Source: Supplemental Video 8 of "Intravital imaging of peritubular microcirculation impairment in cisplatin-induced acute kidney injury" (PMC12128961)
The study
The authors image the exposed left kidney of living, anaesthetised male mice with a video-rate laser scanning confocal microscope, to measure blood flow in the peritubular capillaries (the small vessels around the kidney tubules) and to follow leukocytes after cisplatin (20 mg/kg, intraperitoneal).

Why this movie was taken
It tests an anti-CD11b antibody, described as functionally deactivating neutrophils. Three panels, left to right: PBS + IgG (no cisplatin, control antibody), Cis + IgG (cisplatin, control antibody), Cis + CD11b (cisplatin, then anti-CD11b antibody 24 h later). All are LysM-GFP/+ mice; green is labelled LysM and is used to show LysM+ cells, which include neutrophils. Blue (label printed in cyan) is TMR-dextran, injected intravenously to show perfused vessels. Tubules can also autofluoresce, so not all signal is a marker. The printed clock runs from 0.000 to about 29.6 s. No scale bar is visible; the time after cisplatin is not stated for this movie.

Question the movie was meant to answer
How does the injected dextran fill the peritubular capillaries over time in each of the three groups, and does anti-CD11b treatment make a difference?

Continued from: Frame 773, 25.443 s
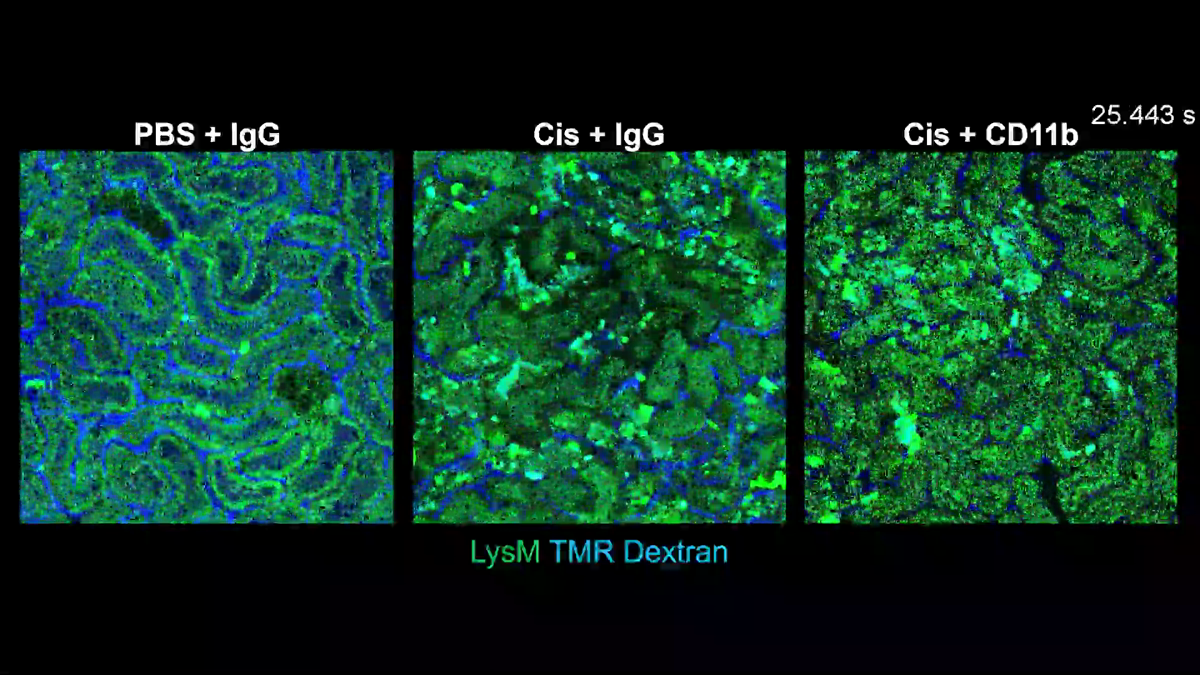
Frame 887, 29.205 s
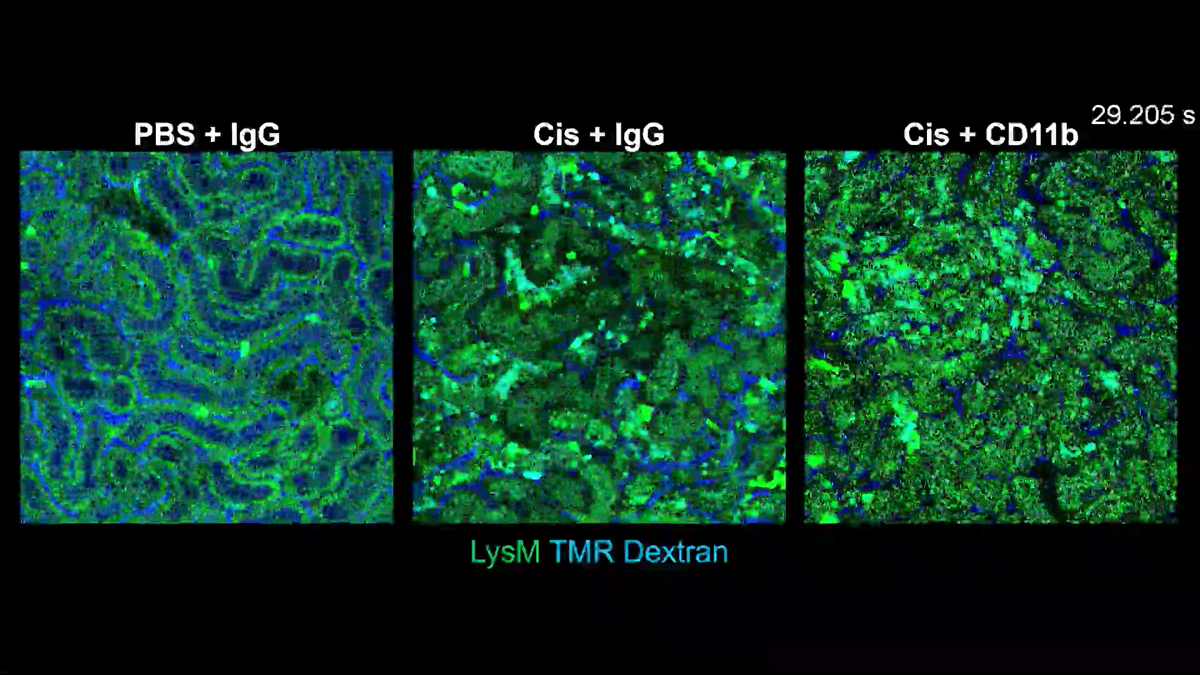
Dextran in the control kidney has settled into a slow balance between capillaries and tubules. The late-filling tubules stop gaining at about 27–28 s, and the capillary mesh loses only a few per cent over the whole interval. The dextran bands and thinner mesh seen at 29.2 s are one phase of breathing, when the imaged depth cuts lumens better than capillaries, not a transfer of tracer. Filtration itself is well supported, because separate tubules filled one group after another, about 3 to 17 s behind the first capillaries. Freely filtered small dextrans are known to do this (PMC8988037), although the dextran size is not given here.

Neither cisplatin kidney shows comparable bands. Even their dim tubules, where bright tissue cannot hide tracer, have gained about a tenth of the control signal or less, so little filtrate has reached these lumens with or without anti-CD11b.

Under anti-CD11b, the vessels hold a faint recirculating plateau. With cisplatin and IgG, loops near the edges persist and most central seams remain unfilled.

Across the movie, anti-CD11b goes with faster, broader filling than IgG after cisplatin, slower than control but close to it in extent. The large clusters never visibly move, and each group is a single field.

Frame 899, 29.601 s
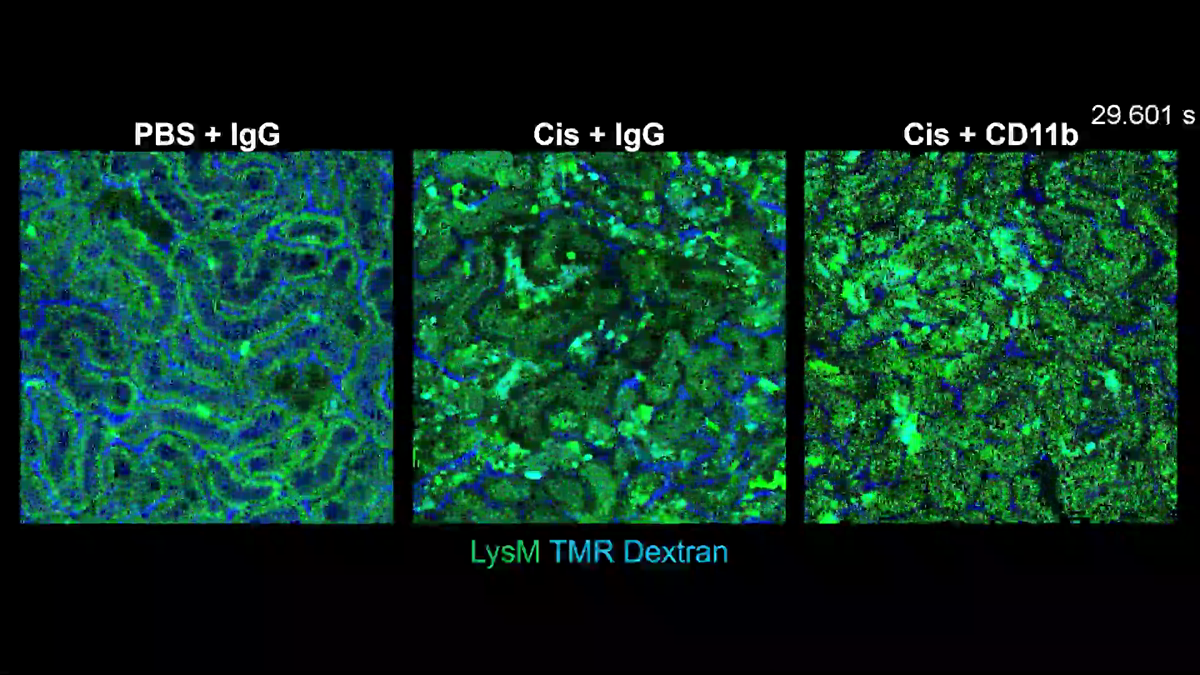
No kidney's perfusion visibly changed in this last 0.4 s. In the control, the capillary mesh regains continuity around the tubules by about 29.3–29.4 s while the dextran bands inside tubules turn hazy, and by 29.6 s the bands return and the mesh thins again. Plasma and filtrate could hardly exchange tracer back and forth that fast. The swing fits the breathing rhythm of roughly 85 cycles a minute seen throughout, moving the imaged depth between capillary-rich and mid-tubule levels. The bands recur in the same tubules, as expected if their lumens hold filtered tracer.

With cisplatin and IgG, the same loops near the edges stay marked and most central seams stay dark. Under anti-CD11b, the same short branches persist through the signal flicker. The bright clusters remain fixed in both, and the LysM+ body caught in a branch under anti-CD11b is still there. The comparison still rests on the main filling wave: fastest in control, slower but nearly as extensive with anti-CD11b, poorest with IgG after cisplatin.

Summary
Peritubular capillaries receive post-glomerular plasma at low pressure, so dextran arrival reports how evenly blood reaches the tubules. Until about 5 s, no kidney showed capillary filling. The control bed then filled from several separate points, probably different efferent arterioles: about half its seams by 6.7 s and just over 70% by about 12 s. Dextran next entered its tubules in sequence, one group from 8.3–9 s and others from about 15 to 22 s, as expected of filtrate passing along nephrons.

After cisplatin with IgG, a few segments carried a faint pulse from about 6.1 s that faded by 10.4 s. The main wave began at about 11 s, spread mainly around the field's edges and peaked at about 20–22 s in roughly a quarter of the seams; most central seams stayed dark to the end. With anti-CD11b, capillaries filled from about 7.2 s, peaked at 13 s in about 60% of the seams, then faded together to a faint plateau, probably bolus washout. The large bright clusters kept their positions in both cisplatin kidneys. Under anti-CD11b, one LysM+ body stopped in a broad vessel at about 1.9 s and left at about 15 s, just before a similar one lodged nearby.

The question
The movie answers this largely in favour of anti-CD11b, for these fields. From first tracer to peak capillary signal took about 4.5 s in control, 6 s with anti-CD11b and 14 s with IgG after cisplatin, or about 9 s from the start of IgG's main wave. Peak coverage followed the same order: just over 70%, about 60% and about 28% of the seams. Anti-CD11b was therefore slower than control but close to it in extent. The 4.818 s frame shows the unfilled beds, and 14.157 s shows the contrast well. By 21.681 s and 29.601 s it reverses in appearance, because edge loops are still filled under IgG while tracer has washed out under anti-CD11b. One field per group and separate injections, including an uneven supply in the IgG kidney, mean that the movie supports a benefit but cannot establish its size or cause.

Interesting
First, anti-CD11b went with better filling although large clusters remained. In neither cisplatin kidney did capillaries next to bright bodies fill clearly less often than those farther away, so the clusters do not simply plug their neighbours. Blockade may instead act on single cells that lodge and leave, or on vascular tone. Confidence is moderate for the observation, low for mechanism. Ly6G and endothelial labelling, with imaging before and after antibody in the same field, would test it.

Second, the cisplatin kidney given IgG kept a central unfilled territory, and its early segments rose and fell together before the main wave. The territory suggests a constricted or blocked arteriole, or local compression by swollen tubules; the shared double pulse points upstream, to arterial supply or the injection. Confidence is moderate that the territory is underperfused. Depth stacks, a recorded injection trace and red-cell tracking would separate these from out-of-plane vessels.

Third, tubules filled with dextran in sequence only in control. Dim tubules in both cisplatin kidneys gained a tenth of that signal or less by the end, so anti-CD11b improved capillary filling without visible filtrate delivery within about 22 s. Reduced filtration, sluggish tubular flow or a smaller tracer dose could explain this. Confidence is high for filtered tracer in control, moderate for the deficit. Small and large dextrans given together, followed for minutes alongside measured filtration rate, would test it.

